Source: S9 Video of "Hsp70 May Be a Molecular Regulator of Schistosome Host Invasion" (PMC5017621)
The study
The authors add small molecules to free-swimming cercariae of the parasitic worm Schistosoma mansoni (NMRI strain), shed from infected snails, and film them in culture wells to ask which molecular pathways act in host-invasion behaviour. No host is present.

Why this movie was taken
PES is used as an inhibitor of the heat shock protein Hsp70, but it has also been linked to blocking apoptosis, so a pan-caspase inhibitor, Z-VAD-FMK, was tested. Four labelled panels: 1% DMSO (solvent control, top left), 25 µM Z-VAD-FMK (top right), 25 µM Z-VAD-FMK plus 250 µM PES (bottom left), 250 µM PES (bottom right). Unstained light microscopy, no fluorescent markers, 40× view, focused on the bottom of the well; animals higher in the water are blurred or unseen. Short clips, filmed at 60 frames per second, at about 10 min, 30 min and 2 h after treatment; the printed clock gives the time point. The first usable frame reads 00h30m, the last 02h00m. No scale bar.

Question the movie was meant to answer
Does caspase inhibition, alone or together with PES, affect the behaviour, position or form of cercariae compared with solvent or PES alone?

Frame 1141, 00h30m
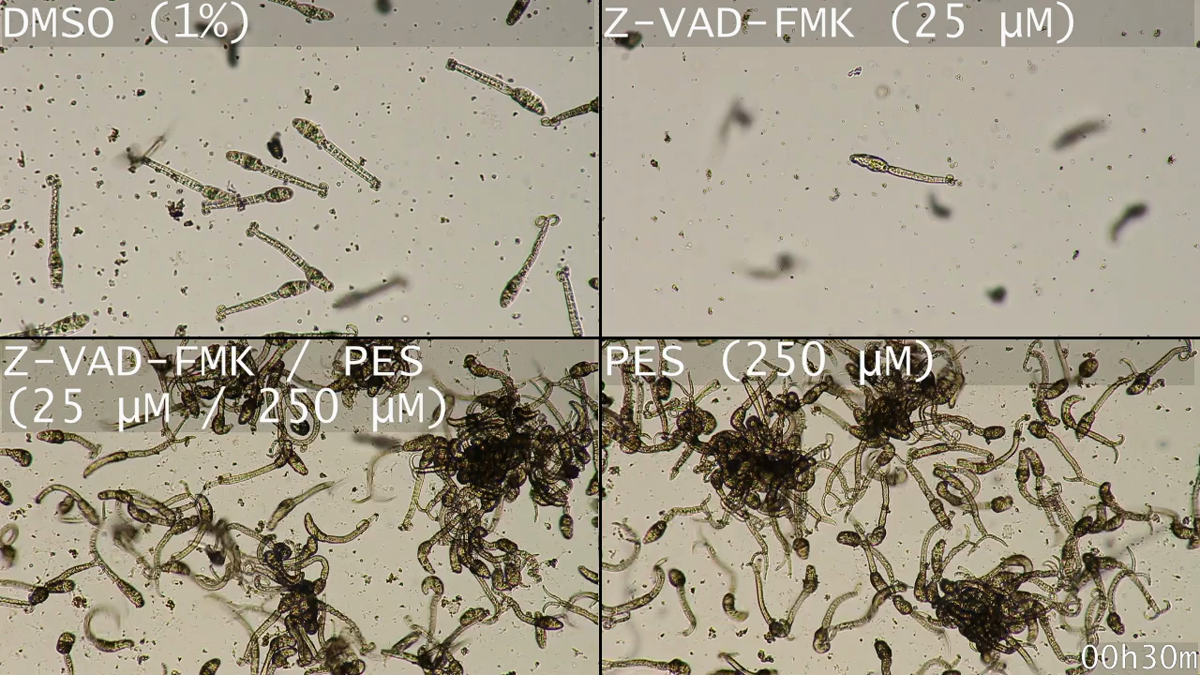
Each cercaria is a non-feeding larva, running on stored glycogen, with a head carrying suckers and penetration glands and a muscular, forked tail. Cercariae normally alternate bursts of swimming with passive sinking. In other work, skin lipids make them attach, release gland contents and shed the tail. With no host here, any invasion-like behaviour must come from the drugs or arise spontaneously. PES targets Hsp70 but may also affect apoptosis; Z-VAD-FMK blocks caspases, so the comparison asks whether caspase inhibition resembles or alters the PES response.

By 30 minutes PES, with or without Z-VAD-FMK, has already set the larvae apart. They crowd the well bottom, many with dark, rounded, apparently contracted heads and bent tails, and many are tangled into dense clumps. Most visible tails are still attached, so this is not wholesale tail loss. Sticky gland or surface secretions might hold the clumps together, but none can be identified here. Solvent controls lie separately, slender and nearly straight, some with curled tail forks, consistent with rest. Under Z-VAD-FMK alone only one larva is clearly in focus, also slender; the blurred ones are higher in the water. Caspase inhibition thus neither reproduces nor obviously prevents the PES state so far, though one still frame cannot show movement or viability.

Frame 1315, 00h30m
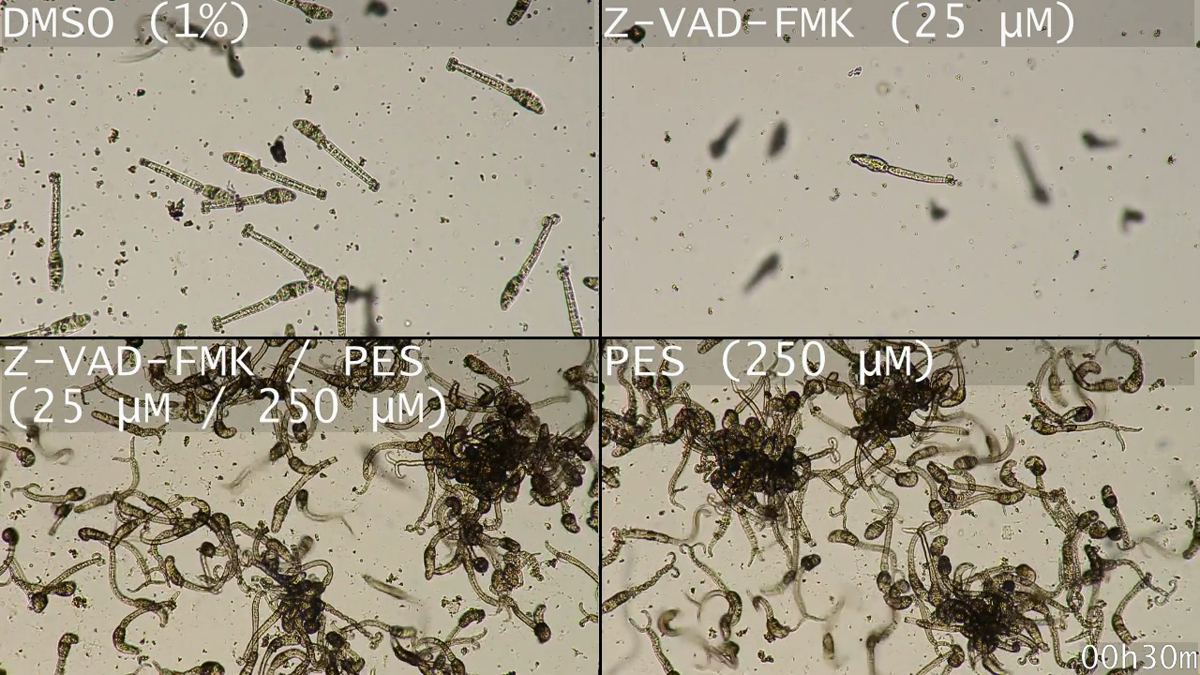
The PES-treated larvae are alive and very active: over this short stretch, loose larvae in both PES wells bend, twist and change places, and tails around the clumps keep shifting while the cores stay put. With Z-VAD-FMK added, at least one free larva's head seems to go from elongated to rounded, so the compact heads are probably repeated muscle contraction rather than fixed damage, although some may just be seen end-on. PES thus appears to drive sustained writhing near the bottom, probably through altered neuromuscular control; the frames cannot tie this to Hsp70. Crowding and movement may help tangle the clumps.

Most DMSO larvae on the bottom rest without moving while blurred neighbours swim past, and one comes to rest beside them. Under Z-VAD-FMK alone, the larva in focus stays still while several above it move in bursts and others hang, so swimming and resting both persist. Similar writhing with or without Z-VAD-FMK argues against a strong caspase requirement.

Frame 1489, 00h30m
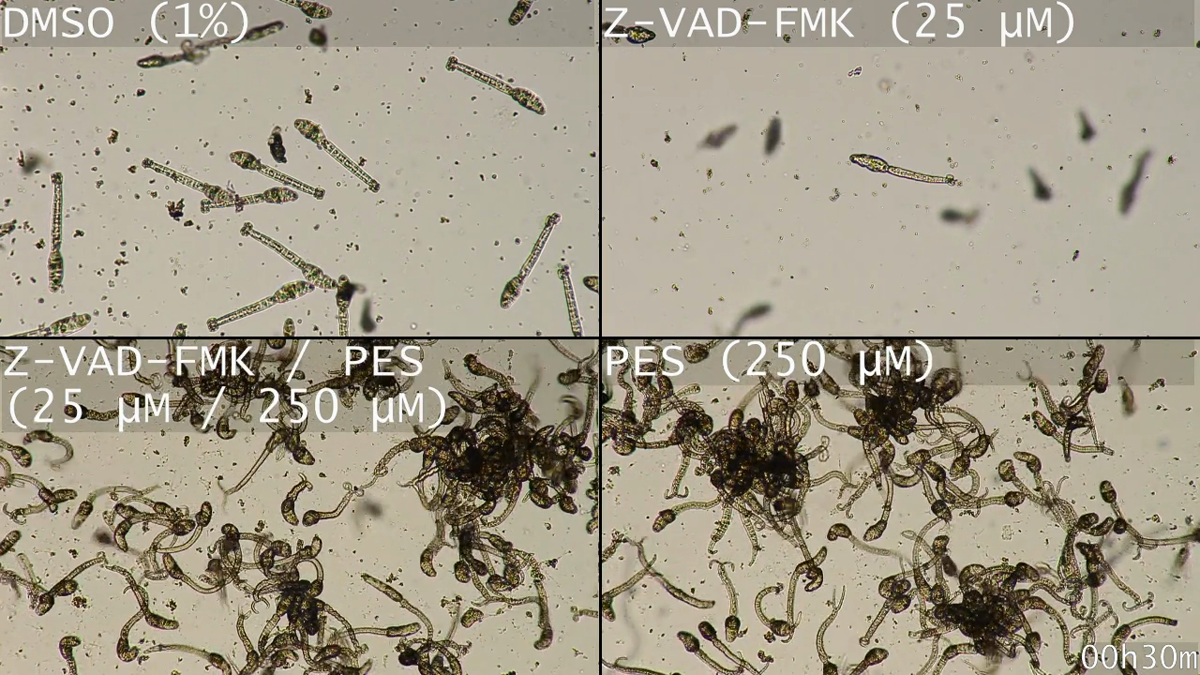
PES keeps the larvae bending hard and fast without carrying most of them far. Within a twelfth of a second, about a third of the larval area in both PES wells changes its outline, against about one per cent among DMSO larvae. Muscles and their nervous drive are therefore working at swimming-like speed, and the fault is probably in coordination rather than strength. Tails that look smeared may be sweeping quickly or lifted off the bottom; the frames cannot always separate these. In the combined treatment, the loose string of larvae beside a dense clump opens, shifts and regroups, while the dense cores persist. Contacts in the loose groups are therefore partly reversible, which fits mechanical tangling; adhesion could still hold the cores.

Under Z-VAD-FMK alone, one suspended larva folds and swims away after hanging still, several others turn or change places in short bursts, and the rest hang while the focused larva rests throughout. That stop-and-go pattern looks like normal intermittent swimming. DMSO larvae on the bottom also keep resting, while a few above them move. The nearly equal activity of the two PES wells shows caspase inhibition neither triggering nor visibly suppressing the writhing, although Z-VAD-FMK's action on worm caspases is not measured here.

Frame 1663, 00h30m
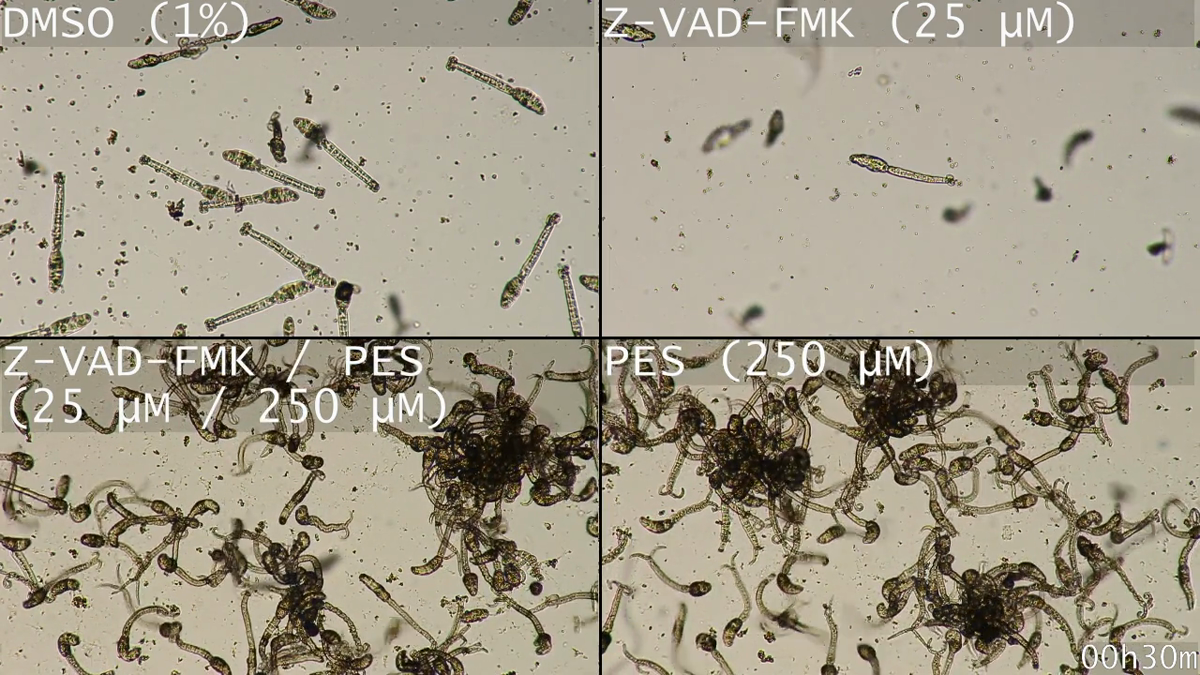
PES drives the head as well as the tail. In the PES-alone well, loose larvae lengthen, bend and round up their heads within about half a second to a second, while their tails curl and straighten. This extends the contraction reading made earlier for the combined treatment: body-wall muscles are still cycling, so the dark, compact heads are at least partly a passing posture. Head and tail have separate muscle groups, so a broad neuromuscular disturbance is likelier than a tail defect, though this is inference.

Larvae between the PES clumps cross and regroup as they writhe, while the dense cores hold, again fitting entanglement with possible adhesion. Writhing looks similar with Z-VAD-FMK added.

A DMSO larva swims in and then halts above resting larvae, which do not respond. Under Z-VAD-FMK alone, a few suspended larvae dart off or reposition while the focused one rests, so intermittent swimming continues in both.

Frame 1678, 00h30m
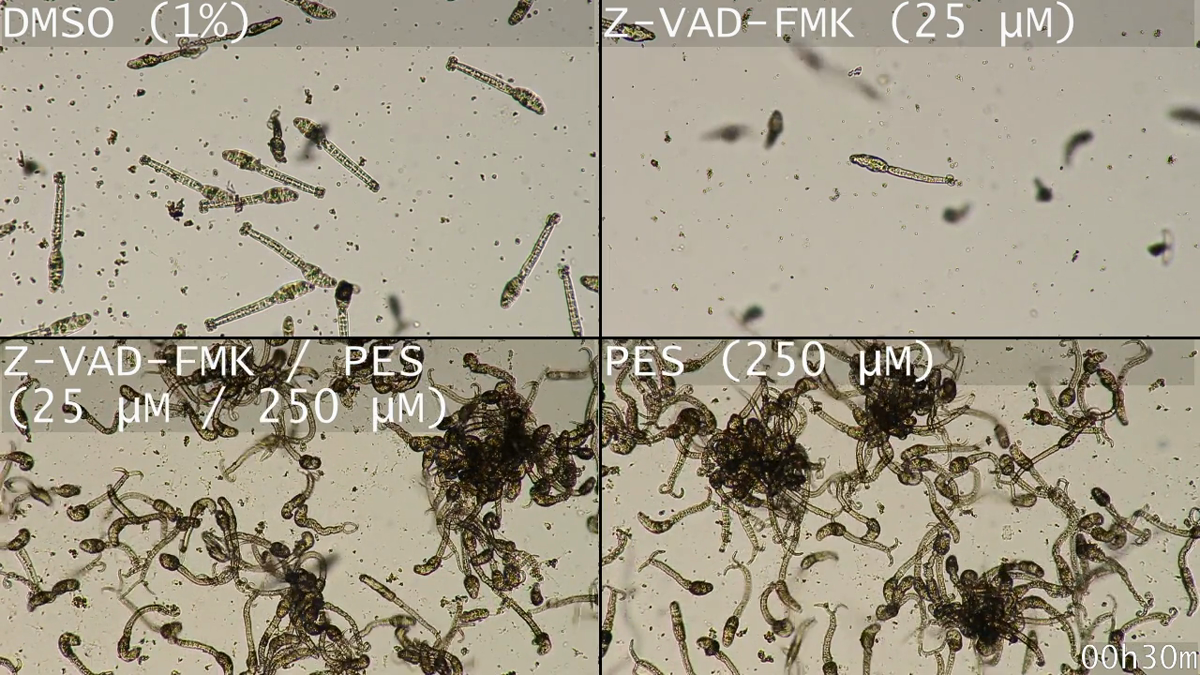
PES-driven contraction reaches the tail forks as well as the head and tail stem. In the combined treatment, one larva's two furcae go from splayed to nearly parallel, then curve until their tips meet, and another tail in the loose group spreads its forks. Within the same fraction of a second, heads beside the dense clump unfold from a blurred knot into longer shapes. Neighbours bend out of step, so each larva probably generates its own motor bursts, although contact could also trigger or deflect them. The dense cores in both PES wells stay put, and PES alone shows comparable bending, so caspase inhibition still makes no obvious difference.

Under Z-VAD-FMK alone, one suspended larva turns almost in place and another bends and sweeps its body while close neighbours hang still, so activity bouts start independently. DMSO larvae remain at rest.

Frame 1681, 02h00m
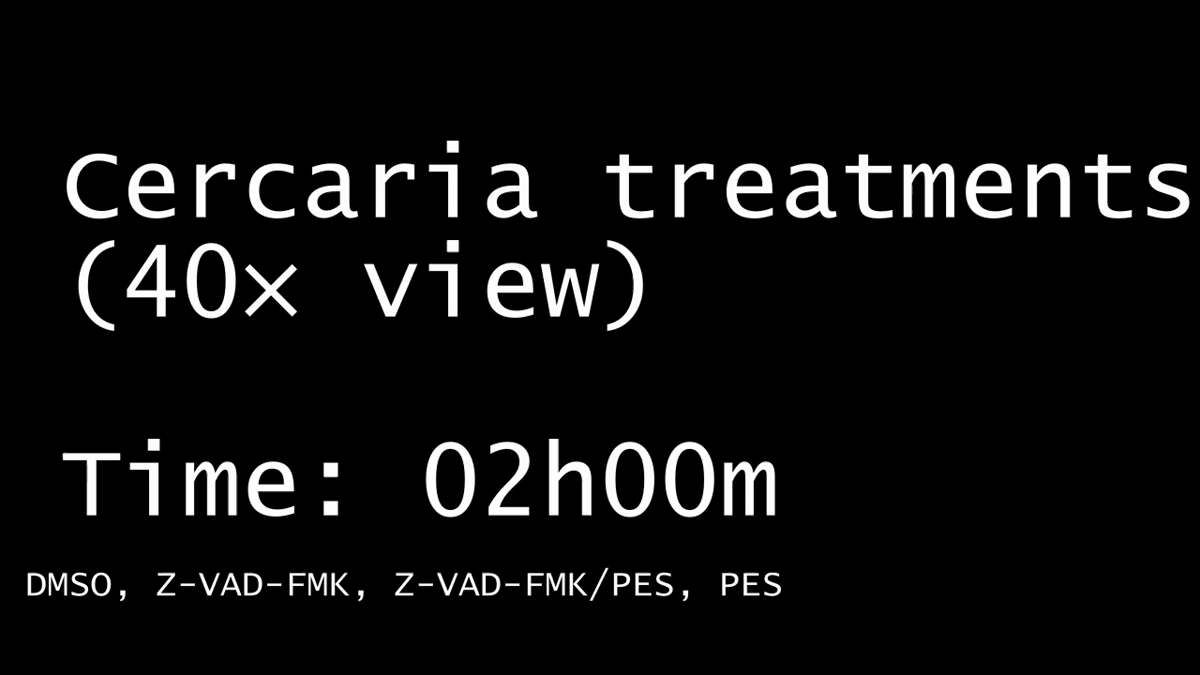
The larvae cannot be seen at this moment: the movie has jumped to the two-hour clip and shows only its title, so the 90 minutes in between went unfilmed here and no change in the animals can be claimed. When last seen at 30 minutes, PES-treated larvae were bent and clumped with or without Z-VAD-FMK, tails mostly attached, while DMSO larvae lay straight and separate.

The longer exposure tests what that state leads to. Sustained writhing should draw down glycogen, so the larvae might tire, become paralysed or die; they might instead recover, or shed tails. A slow caspase-dependent injury could also emerge only now, in which case the two PES wells should diverge. If they still match, caspases become less likely to matter, provided Z-VAD-FMK reaches its target in the worm.

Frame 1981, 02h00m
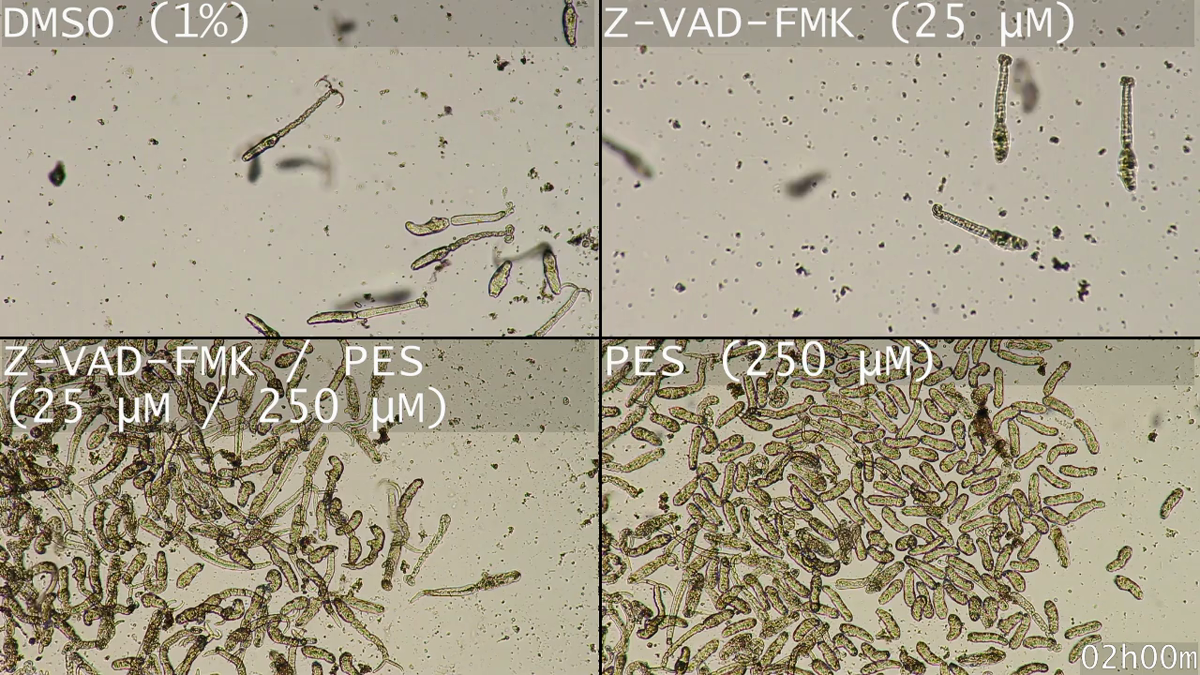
By two hours most larvae in the PES-alone field have lost their tails. The bottom is covered with short, sausage-shaped bodies, only a minority with a tail attached, mostly toward the denser side of the crowd, and no tight clump lies in this field. In other work, tail loss accompanies skin penetration and the change to a schistosomulum (PMC9062357). Here it could be that program starting without a host, or mechanical breakage at the head-tail junction after prolonged writhing; shape alone cannot show transformation.

With Z-VAD-FMK added to PES, many tails remain attached, although tailless bodies lie among them. The two PES wells no longer match. Z-VAD-FMK might delay tail loss, through caspases or through the cathepsins and calpains it also hits in other systems (PMC9304259). Yet another PES-alone well in this study also keeps many tails at two hours, so wells under the same drug vary enough that this contrast cannot yet be credited to the inhibitor.

Under Z-VAD-FMK alone, larvae keep straight, attached tails. DMSO larvae mostly stay slender, with two apparently tailless bodies among them. Viability cannot be judged from this still.

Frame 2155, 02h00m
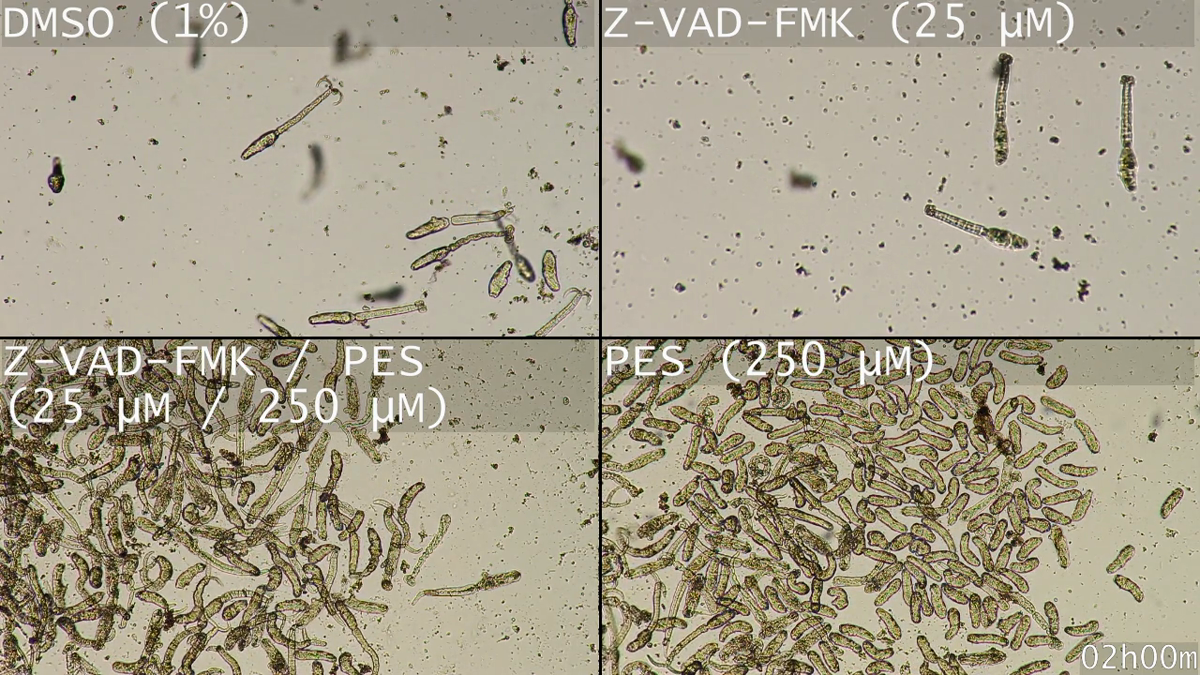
At two hours the PES larvae are still alive, but their fast writhing has largely gone. Only about two to four per cent of the larval area in each PES well now changes outline within a twelfth of a second, compared with more than a third at 30 minutes; over about three seconds, though, most bodies still shift, bend or regroup. Slow contraction therefore outlasts the rapid bursts. Spent glycogen, neuromuscular fatigue or drug damage could cause this, and none is measured. Tail loss alone is a poor explanation, because the combined treatment has slowed too with many tails attached. Tailless bodies in PES alone still bend, so head muscle works after tail loss. Of three isolated ones beside the crowd, one slowly straightens and the others barely move. In the combined treatment, a tailed larva at the crowd's margin repeatedly flexes its tail while its head end stays among its neighbours.

One DMSO larva curls and extends its head again and again while its tail lies almost still. Head and tail can evidently act separately, and this may be crawling-type probing. Above it, a swimmer leaves, another reorients and hangs, and a third rests beside its neighbours. Under Z-VAD-FMK alone, bottom larvae rest while suspended ones turn or drift, so caspase inhibition alone still resembles normal stop-and-go behaviour.

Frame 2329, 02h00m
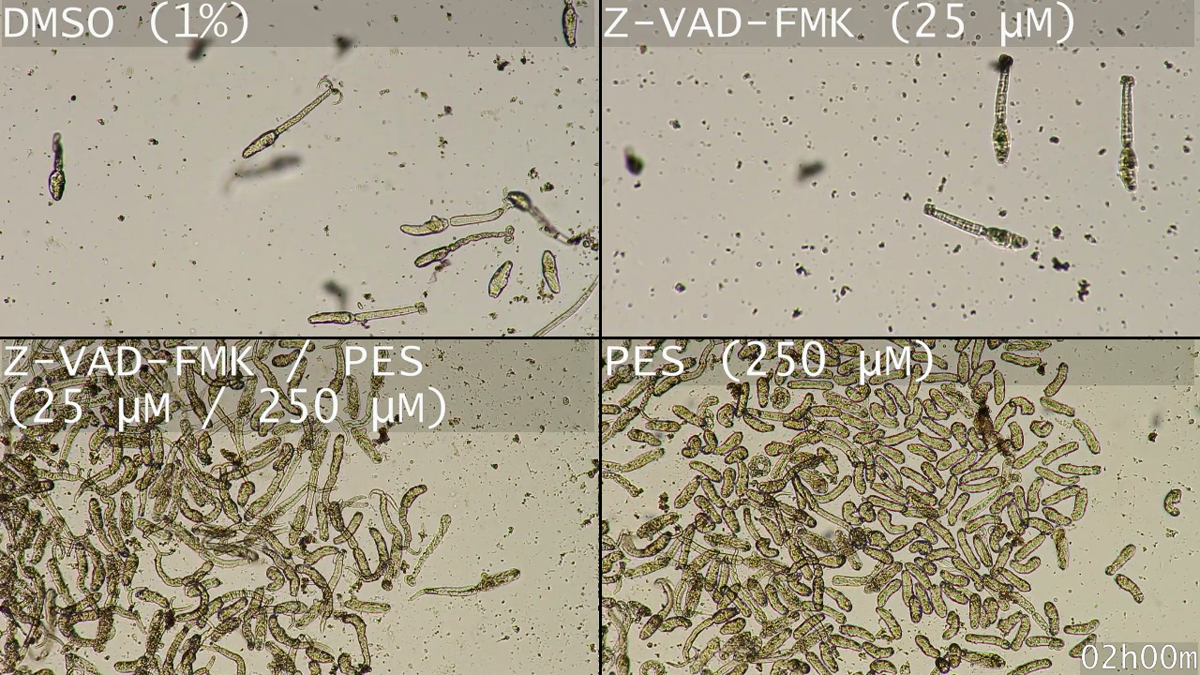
Detached heads still run their own motor output in PES alone. An isolated tailless body beside the crowd curls from nearly straight into a C over one to two seconds, while the two beside it hardly move. Without neighbours touching it, the bend is probably self-generated, so contact is not needed to trigger the response. In the combined treatment, heads bend and tail forks open and close with many tails still attached, so three more seconds of motion bring no visible wave of shedding.

The same DMSO larva coils its head tightly and re-extends it while the tail stays almost straight, so spontaneous probing occurs without drug. Two tailless bodies beside it lie still, suggesting a low background of tail loss. One swimmer reorients and settles at their tail tips. Elsewhere in the well, a larva standing on its head slowly tips over, its tail coming down toward the bottom without a beat, which looks like passive settling into rest.

Under Z-VAD-FMK alone, a suspended larva briefly turns, then hangs again, while the three bottom larvae rest.

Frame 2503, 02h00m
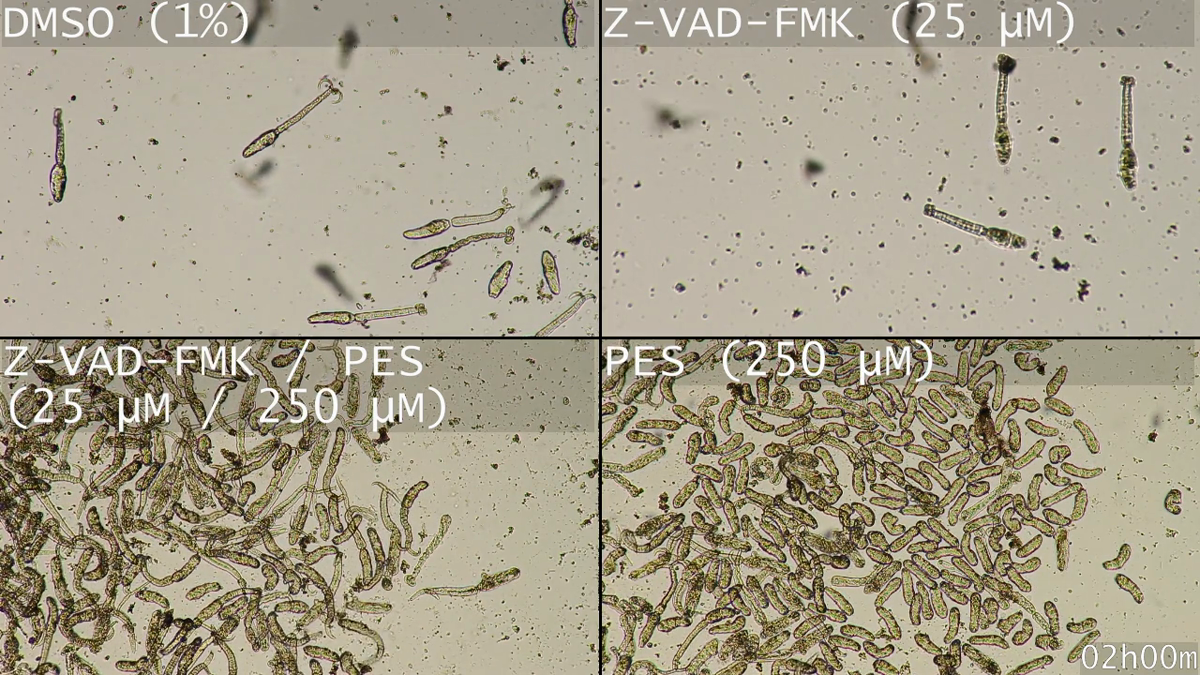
Both drug-free and caspase-inhibited larvae can still switch from rest to full swimming. The DMSO larva that had settled at its neighbours' tail tips lifts off within about half a second, its head and tail sweeping through wide bends, while the resting larvae and two tailless bodies beside it do not respond. The probing DMSO larva has straightened again with its tail attached, so its head coiling is reversible and has not led to shedding so far. Under Z-VAD-FMK alone, a larva that hung still for over a second turns side-on and swims away; the bottom three stay at rest.

PES alone still gives local bending rather than travel. One of the two isolated tailless bodies that had hardly moved now kinks, while the C-shaped one stays curled, so detached heads probably fire their own bouts at different times. Crowded bodies shift in both PES wells, and with Z-VAD-FMK many tails remain attached. The difference in tail loss holds, but its cause remains open.

